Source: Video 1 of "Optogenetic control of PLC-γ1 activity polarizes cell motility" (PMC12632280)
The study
The authors use blue light to bring PLC-γ1, a lipid-hydrolysing enzyme, to the plasma membrane of Plcg1-null mouse embryonic fibroblasts, and study enzyme regulation and cell motility.

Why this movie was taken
It compares wild-type (WT) enzyme with variants previously classed as weakly (R48W), moderately (P867R) or strongly (S345F, D1165H) activating. Five columns, one line each. Top: confocal images of the HaloTag-fused enzyme labelled with JF646, apparently in inverted grey (darker = more signal). Bottom: cell mask compared with the mask just before photoactivation (black outline): red protruded, blue retracted, tan common pixels. Frames before photoactivation also appear to be compared with that later outline. Dashed blue box: region for 488-nm illumination, typically 27 µm wide; it is drawn in both the first and last frames, so its presence may not mean the light is on. Light onset and offset are not stated. Frames every 15 s; printed clock 00:00 to 25:12 (mm:ss). Scale bar 20 µm.

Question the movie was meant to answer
Does local illumination change cell-edge behaviour, where, and does this differ between variants?

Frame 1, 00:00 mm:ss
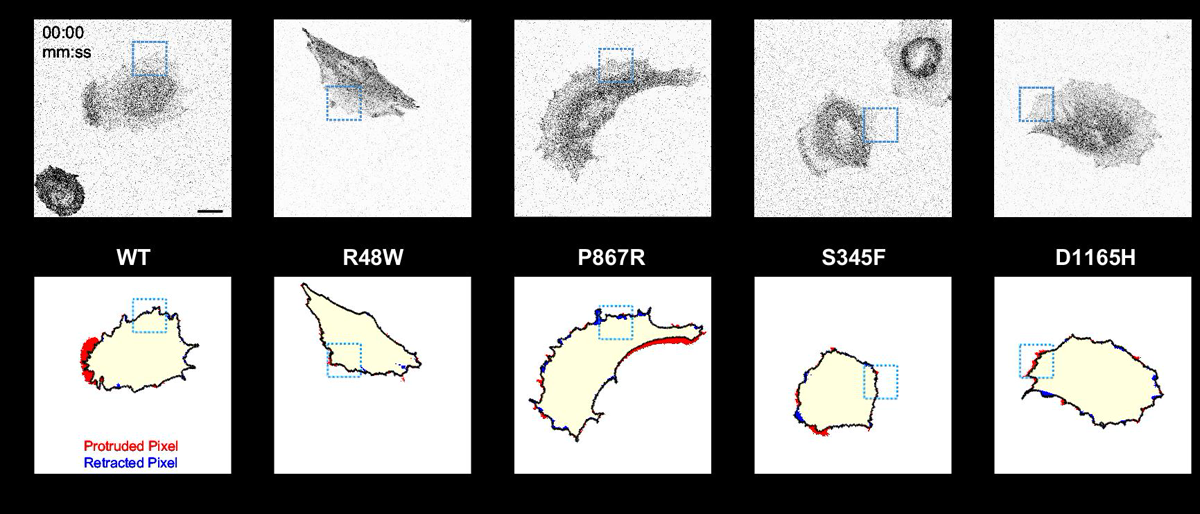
These fibroblasts lack their own PLC-γ1, so each cell relies on the tagged enzyme it was given. Normally, growth-factor receptors recruit PLC-γ1 through its SH2 domains and phosphorylation relieves its autoinhibition; it then cleaves PIP2 in the membrane into IP3, which releases calcium, and DAG, which recruits effectors such as PKC. In other work on fibroblasts, PLC–PKC control of myosin II is needed to migrate up a growth-factor gradient, and DAG concentrates at the leading edge (PMC7164671). Here light replaces the recruitment step. The experiment asks whether bringing the enzyme to one stretch of membrane is enough to move that edge, or whether it must also be primed. The variants should differ in kind as well as degree: P867R and D1165H disrupt autoinhibitory contacts, whereas R48W leaves the resting enzyme close to wild type and probably only steadies the active form once it is on membrane (PMC7004563).

For now the enzyme looks largely cytosolic: it fills the cell bodies, leaves a pale, probably nuclear area in S345F, and shows no clear enrichment at any boxed edge. The dense WT patch at the side away from the box, and a similar rim on S345F's far flank, may be thicker or ruffling margins. The cells are already motile. Because the reference outline probably comes later, “protruded” areas here, notably that WT margin and the concave side of P867R, mark ground given up before illumination. Any light response must therefore be judged against this spontaneous remodelling.

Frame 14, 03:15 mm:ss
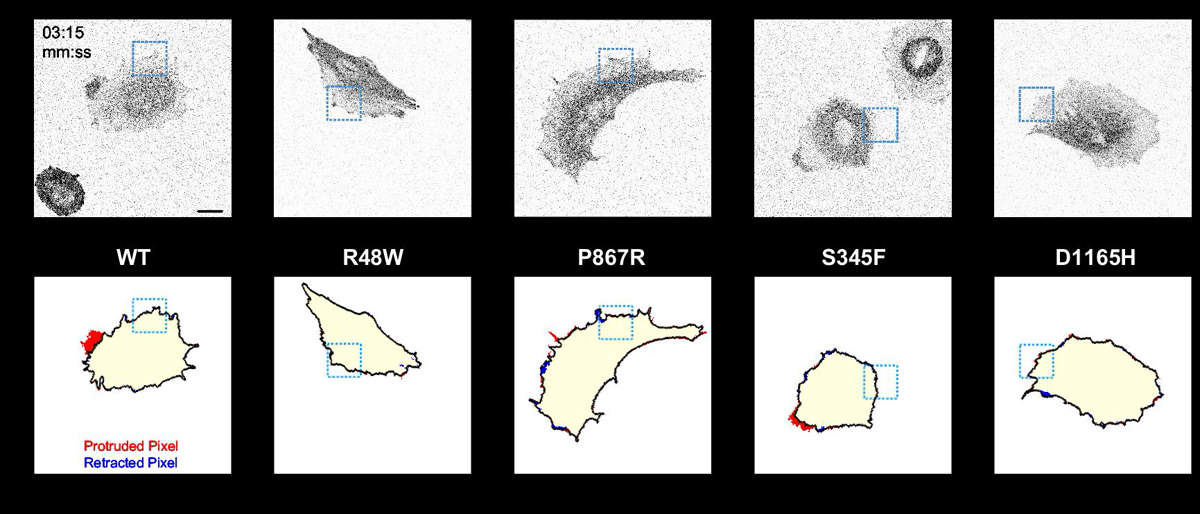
The cells are still remodelling spontaneously, and most of the ground changing hands is withdrawal away from the boxed edges. In WT, the dense flank band shortens steadily from one end and gathers into a small knot, probably a thick ruffle drawing along the flank as the margin beneath it pulls in. S345F does something similar: a flap along its side draws down into a compact lump at one corner. The extra signal in both is probably thickness, though local membrane recruitment can't be excluded. P867R's concave side draws in steadily at about 0.7 µm per minute, probably under actomyosin tension between its anchored ends, while its convex side extends small projections that mostly withdraw within a minute or two.

Two boxed edges are not quiet even now. P867R's slowly fills in shallow notches in its outline, and in S345F signal builds up inside the box behind a margin that itself stays put, as though the thicker cell body were sliding toward it. R48W barely moves and D1165H only a little. All five cells now come closer to their outlines, which supports a later reference time. None of this has the abrupt, box-shaped rise in enzyme expected of recruitment: it is baseline motility, and it already partly favours two of the chosen sides.

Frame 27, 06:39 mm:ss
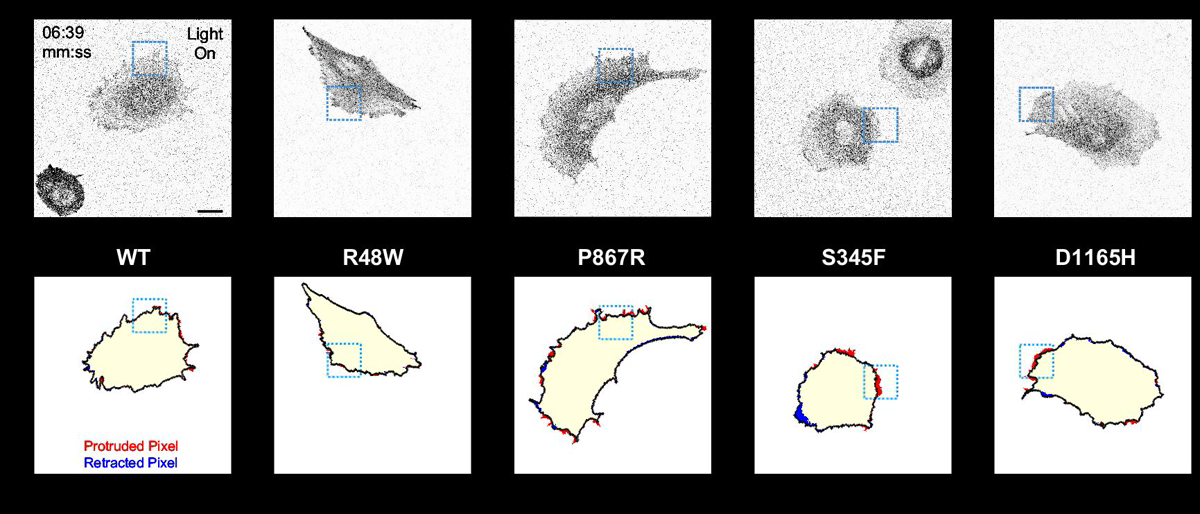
The light has just come on (its label is absent at 04:45 and present at 05:09), and it brings enzyme to the boxed membrane promptly. In R48W and D1165H the gain is square-edged and matches the box: R48W's boxed signal, relative to the rest of the cell, rises by about three-quarters by 06:24, and D1165H's more than doubles by 06:39. P867R's box darkens too. WT gains a smaller amount, from a dim starting level. S345F's box was already darkening before the light, so recruitment there cannot be separated from the cell body moving in.

Recruitment alone has not moved every edge. S345F advances first: its boxed margin, stationary until the last minute before the light, creeps outward clearly from about 05:43. D1165H follows with a thin rim by 06:39. Local DAG–PKC signalling may be favouring protrusion there, though nothing here reports it. S345F also extends outside its box, and its opposite corner was withdrawing before the light, so part of this is baseline motility. P867R sprouts small projections in and around its box, much as before. WT and R48W edges hardly move, even though R48W has recruited as plainly as any cell.

On WT's unlit side, the knot has spread back along the flank to the lower margin as a thin dense strip and is fading there, as expected of a ruffle passing around the cell. That began before illumination.

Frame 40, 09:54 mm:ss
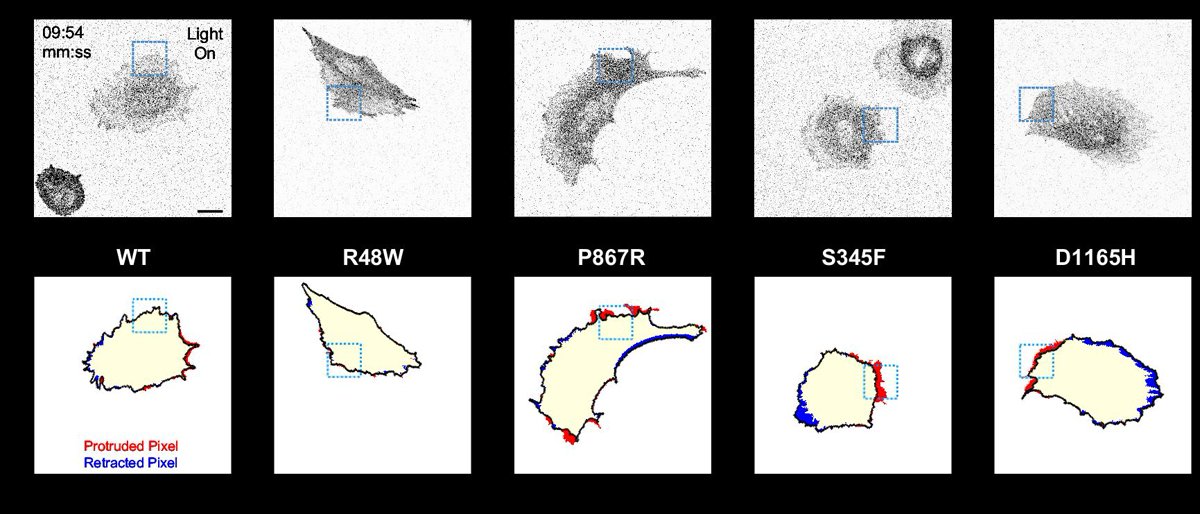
The two strongly activating variants are starting to polarise toward the light. S345F keeps its boxed margin extended while its earlier protrusion outside the box is withdrawn, so its advance now concentrates in and just beside the illuminated stretch; its opposite corner goes on withdrawing, roughly doubling the ground lost since 06:39, a trend that began before the light.

D1165H shows a different order. Its thin rim shrank by 07:39, so that first advance was not sustained. The far margin began drawing in from about 07:00, markedly by 08:54, and only by 09:09 did the front re-extend strongly in and beside the box, after a smaller attempt at 08:24 fell back. Local DAG–PKC signalling could relax myosin at the front, while diffusible IP3-driven calcium might raise contractility elsewhere, but neither is measured here.

P867R's boxed region has become its darkest lit margin, with broader projections there and alongside. Recruitment probably started this, but the concave side keeps moving toward the box at much its earlier pace, so some of the gain is probably thicker cell body arriving. It also extends at its distant lower end, so localisation is weaker. R48W's boxed edge remains nearly still although enzyme there has roughly doubled relative to the rest of the cell, and WT's stays still with its smaller gain; WT's modest protrusion is on an unlit flank. So far, recruitment alone appears insufficient.

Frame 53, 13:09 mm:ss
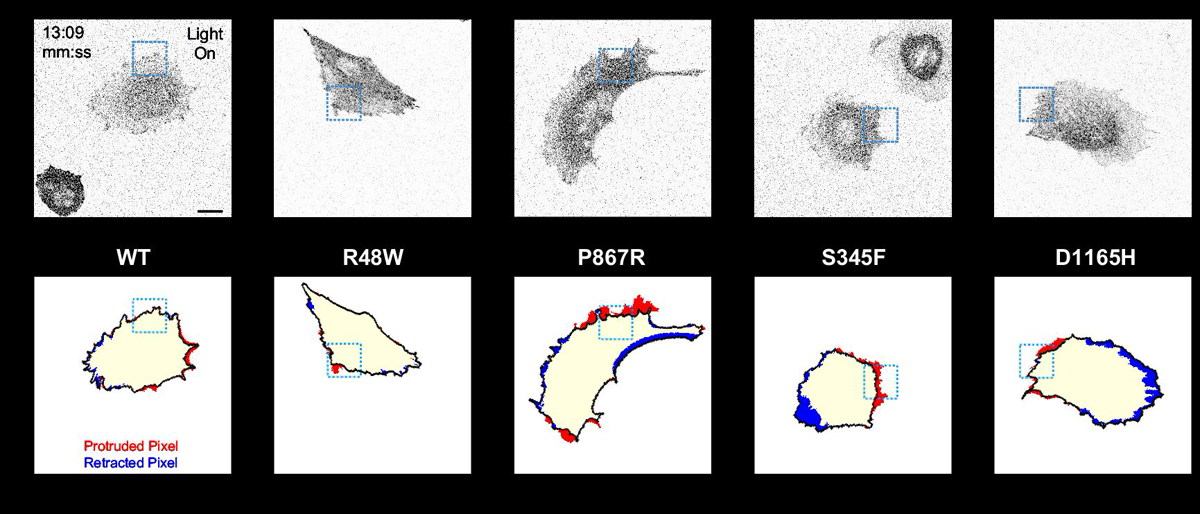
P867R now turns its scattered projections into a more sustained advance. A thin spike grows out near the box by 10:54, then gives way to broader lobes from about 12:09, the largest just beside the box. Actin is probably filling in as lamellipodium around the enzyme-rich zone, with the offset perhaps reflecting lateral spread of DAG or a pre-existing active margin. Its unlit convex flank meanwhile loses a little ground, so the cell is becoming more polarised, although its distant lower end stays extended.

S345F's front broadens by 11:39, then partly falls back, while its opposite corner continues withdrawing. D1165H's front also fluctuates: the lower part extends, then recedes by 12:39, yet its far margin keeps drawing in throughout, adding more than half again to the ground it had lost by 09:54. Recruitment thus appears to bias repeated protrusion and retraction rather than drive steady advance, and rear withdrawal need not track front growth.

R48W gains a small boxed protrusion from about 12:09 that persists, so even this weak variant may respond late. WT's boxed edge remains still.

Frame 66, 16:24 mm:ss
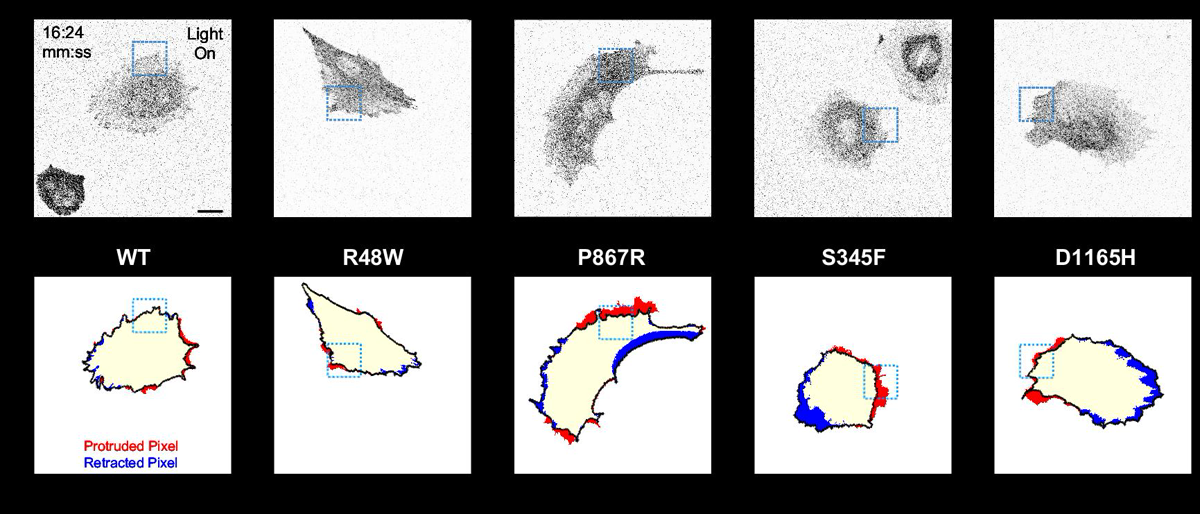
P867R is consolidating its response: the separate lobes fuse into a nearly continuous lamellipodium-like band along and beside the boxed edge by about 14:09–14:39. The band then holds with little further advance, while the box stays the darkest part of that margin. Protrusion and withdrawal may now be near balance there, limited perhaps by membrane tension, adhesion or PIP2 supply, none of which is measured. The concave side does not rest: it keeps drawing in at about the rate it had before the light, so the whole arm is shifting toward the lit side and carrying thicker cytoplasm with it. The unlit lower end keeps sending out spikes.

S345F's front broadens again by 14:39 and largely persists in and just below the box, so its advance is steadier than before. D1165H instead shifts activity between the two sides of its box: the upper shoulder swells by 15:25 and then shrinks, while the lower corner recedes and re-extends by 16:24. Its far margin is now close to a plateau.

R48W keeps a thin boxed gain but also extends slightly on its opposite, unlit flank from about 14:54, which weakens my suggestion of a late light response. WT's boxed edge remains still.

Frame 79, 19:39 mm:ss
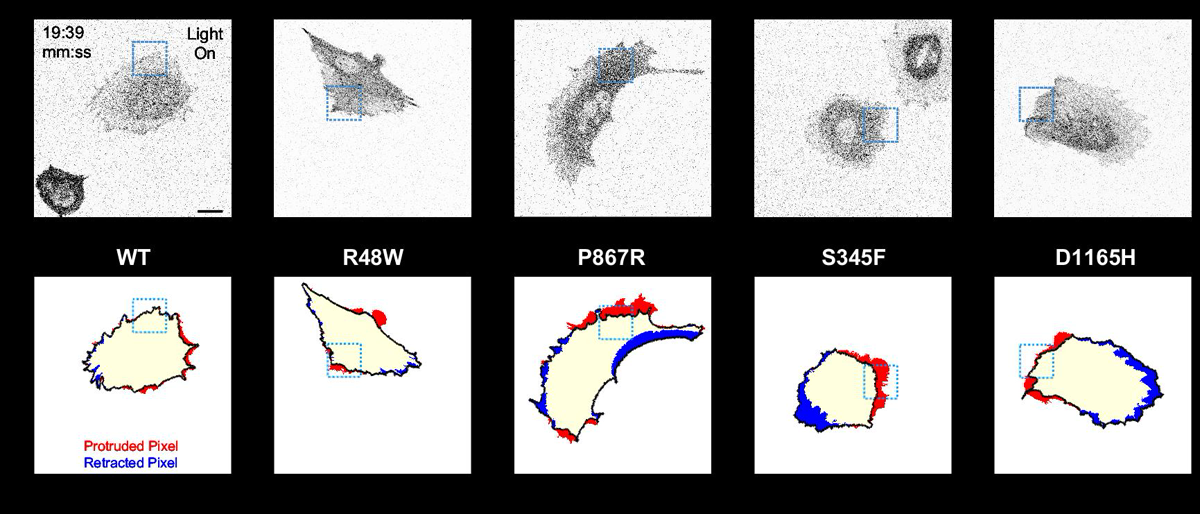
S345F is now extending along its whole illuminated edge. Its advance was strongest in the lower box around 16:54–17:24, evened out by 18:39, then grew at the upper shoulder, in and just above the box, by 19:39. Protrusive activity is thus travelling along a persistent front rather than pushing one fixed spot, perhaps as actin assembly and adhesion turn over. The opposite corner loses a little more ground, so the cell keeps and slightly strengthens its polarity.

D1165H still alternates: its upper shoulder swells by 18:09, shrinks by 18:39 and partly regrows, while its lower corner remains extended. The edge between them stays fingered, possibly folds or retraction fibres, so growth flanks the lit stretch more than it fills it. P867R pushes its boxed edge out by roughly another 2–3 µm with the box still dark, while its unlit lower end loses some ground.

R48W sends out a rounded knob on its unlit flank from about 18:39, probably a bleb or ruffle, while its boxed gain grows briefly and then shrinks. The knob soon covers more than twice the area of the boxed gain, which further weakens a local light response. WT's boxed edge remains still.

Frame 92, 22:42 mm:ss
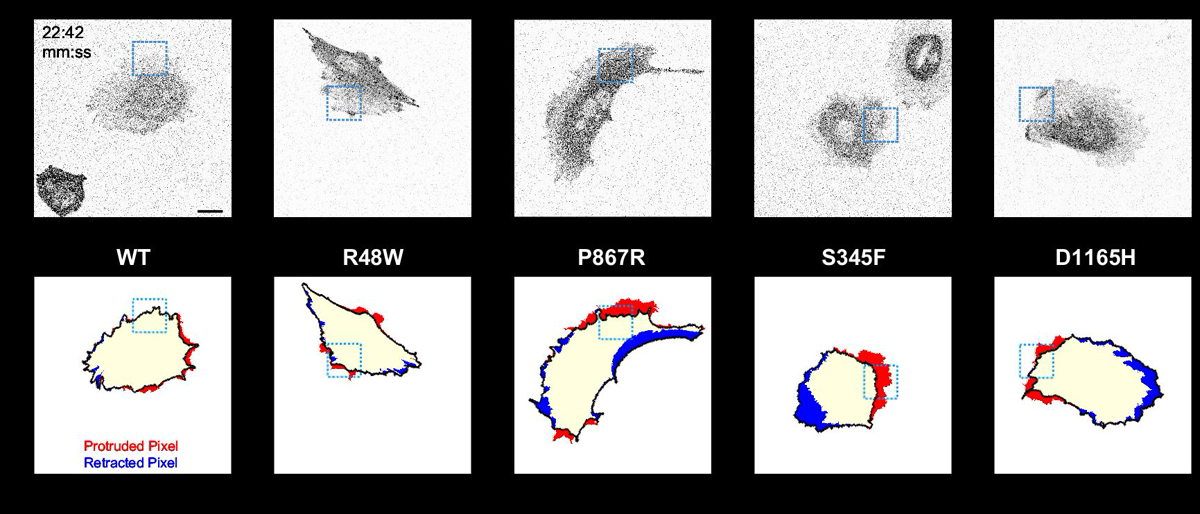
The light has gone off (its label is present at 20:09, absent by 20:12), and the enzyme leaves the boxed membrane quickly. In R48W the boxed signal has lost about half its gain by 20:28 and is back near its starting level by 20:57, as expected if the photoswitch relaxes with a half-life of tens of seconds, like the iLID switch elsewhere (PMC10393062). WT's smaller gain also disappears, and D1165H's takes about two minutes, blurred by its folded edge. P867R is the exception: its box stays dark, losing little, so most of what lingers there is probably thicker cell body rather than light-held enzyme.

The edges do not collapse with it. S345F keeps and even slightly enlarges its front, strongest at the upper shoulder and in the box, and its opposite corner withdraws a little further. P867R keeps most of its band, losing some at one end, while its unlit lower end changes little. D1165H even fills in its fingered boxed edge with a thin, smoother margin by about 21:42, which hints that strong local activity had been holding the lit stretch back; its far margin remains largely retracted. Protrusion and polarity thus outlast enzyme release by at least two minutes, probably because actin, adhesions or residual DAG turn over more slowly than recruitment.

R48W's unlit knob shrinks by about a third by 21:42. WT's boxed edge stays still.

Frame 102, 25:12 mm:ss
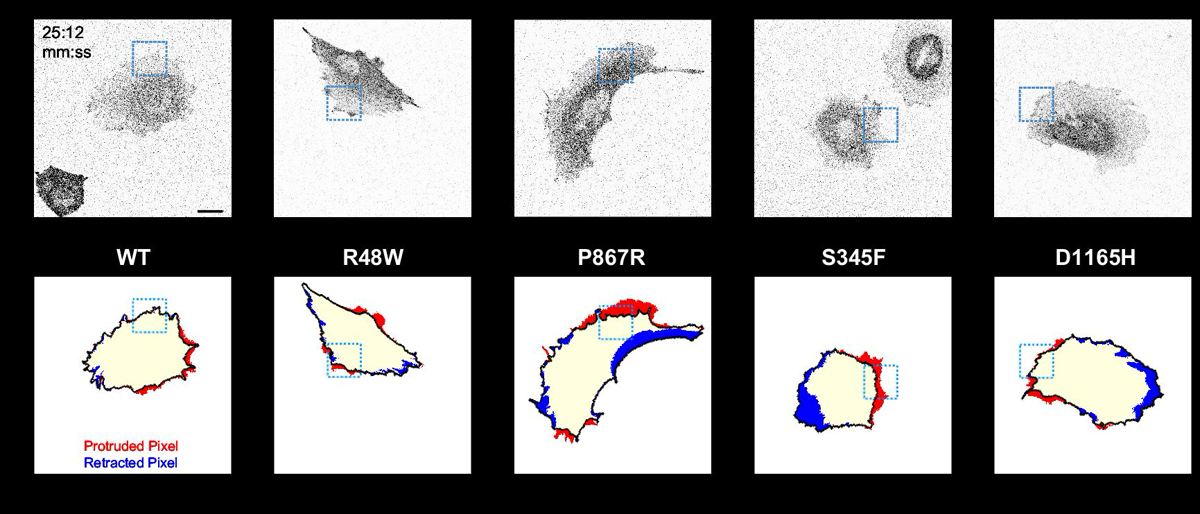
The two strongly activating variants are now losing ground at the front, some three to five minutes after the light went off, as expected if continued protrusion needs enzyme at the membrane. S345F's front thins from about 23:57, most clearly in the box, where the edge falls back by about 3 µm and leaves a narrow rim by 25:12; almost no signal remains where it stood, so this is mainly real withdrawal. D1165H's upper shoulder shrinks to a trace, its dense boxed fold fades and much of the boxed gain is gone, while its lower corner keeps a thin one. Residual DAG may have decayed as actin and adhesions turned over, but these fronts also fluctuated under light.

Polarity outlasts protrusion: S345F's opposite corner and much of D1165H's far margin stay withdrawn. P867R keeps most of its band, perhaps on stabler adhesions or because thicker cell body has moved in behind it; its concave side has nearly stopped drawing in.

R48W's unlit flank has regained ground, partly as a second lobe beside the knob. WT's boxed edge never clearly advanced. R48W recruited plainly and responded little, so recruitment alone looks insufficient, and the contrast suggests it works best in variants that are also activated, but one cell per variant cannot establish that.

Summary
PLC-γ1 cleaves membrane PIP2 into IP3 and DAG. Here light replaces receptor-driven recruitment. P867R and D1165H weaken autoinhibition, whereas R48W is nearly wild type until active at membranes (PMC7004563). Before illumination all five cells were already remodelling: WT's flank ruffle travelled around the cell, P867R's concave side drew in, and cell body slid toward S345F's box. The light came on between 04:45 and 05:09. Enzyme then gathered in the boxes, most sharply in R48W and D1165H, modestly in WT; in P867R and S345F shifting cell body adds to the signal. S345F's lit edge, still until about then, advanced clearly from 05:43 and kept a fluctuating front as its opposite corner withdrew further. D1165H formed a brief rim by 06:39, lost far margin markedly by 08:54, then alternated between protrusion and withdrawal around its box. P867R's scattered projections became lobes from about 12:09 and a nearly continuous band by 14:39. R48W changed little at its lit edge; WT's never clearly advanced. The light went off between 20:09 and 20:12, and R48W's enzyme was released within about a minute. Fronts outlasted it by minutes. By 25:12 S345F's was thinner and most of D1165H's boxed gain was gone, but P867R kept most of its band.

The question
Partly. Illumination is followed by edge advance in P867R, S345F and D1165H, in and beside the box, with withdrawal elsewhere; compare 04:30, when each cell matches its outline, with 13:09 and 19:39. By light-off, S345F and P867R had each gained roughly 350–400 µm² in and within about 10 µm of the box, D1165H about 120 µm² with the least stable front, R48W about 50 µm² and WT almost none. R48W's gain is outweighed by growth on its unlit flank. Because R48W clearly recruited enzyme, recruitment alone looks insufficient, which fits a need for an activated enzyme as well. In companion movies, recruited tag alone leaves the lit edge almost still, and S345F with an added H335-site mutation (probably lipase-dead) recruits but barely protrudes there while lit, so light by itself is an unlikely cause. However, there is one cell per variant, spontaneous motility is substantial, some withdrawal began before light, and recruitment was not equal. No ranking of variants is established.

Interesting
1. The moderately activating P867R held the steadiest front, which largely survived light-off. Its box also stayed dark after release, so part of its “enrichment” is probably cell body shifting forward, and its concave side was already moving that way before light. Stronger variants might instead deplete PIP2 or engage feedback. Low confidence. Test with a membrane-recruitment ratio against a volume marker, plus PIP2 and adhesion reporters, in many cells.

2. D1165H's far margin withdrew before its front re-extended. Diffusible calcium, or tension transmitted across the cell, could trigger rear contraction. In companion S345F movies, cells given the calcium buffer BAPTA-AM or the PKC inhibitor Gö6976 still protrude, but less, and hardly withdraw elsewhere; these are single cells. The order is visible, so moderate confidence in it, but low in the cause. Test with calcium and myosin imaging or ROCK inhibition in D1165H.

3. Protrusion often peaked beside the box: P867R's largest lobe at 13:09, D1165H's shoulder and lower corner at 19:39. DAG or enzyme may spread sideways, or pre-existing active margins may respond best. In a companion movie, moving the box to another side of one S345F cell brings a new front there, again spreading past the box, so the site is not fixed by prior polarity alone. Moderate confidence in the offset, low in its cause. Test with a DAG sensor and smaller boxes.

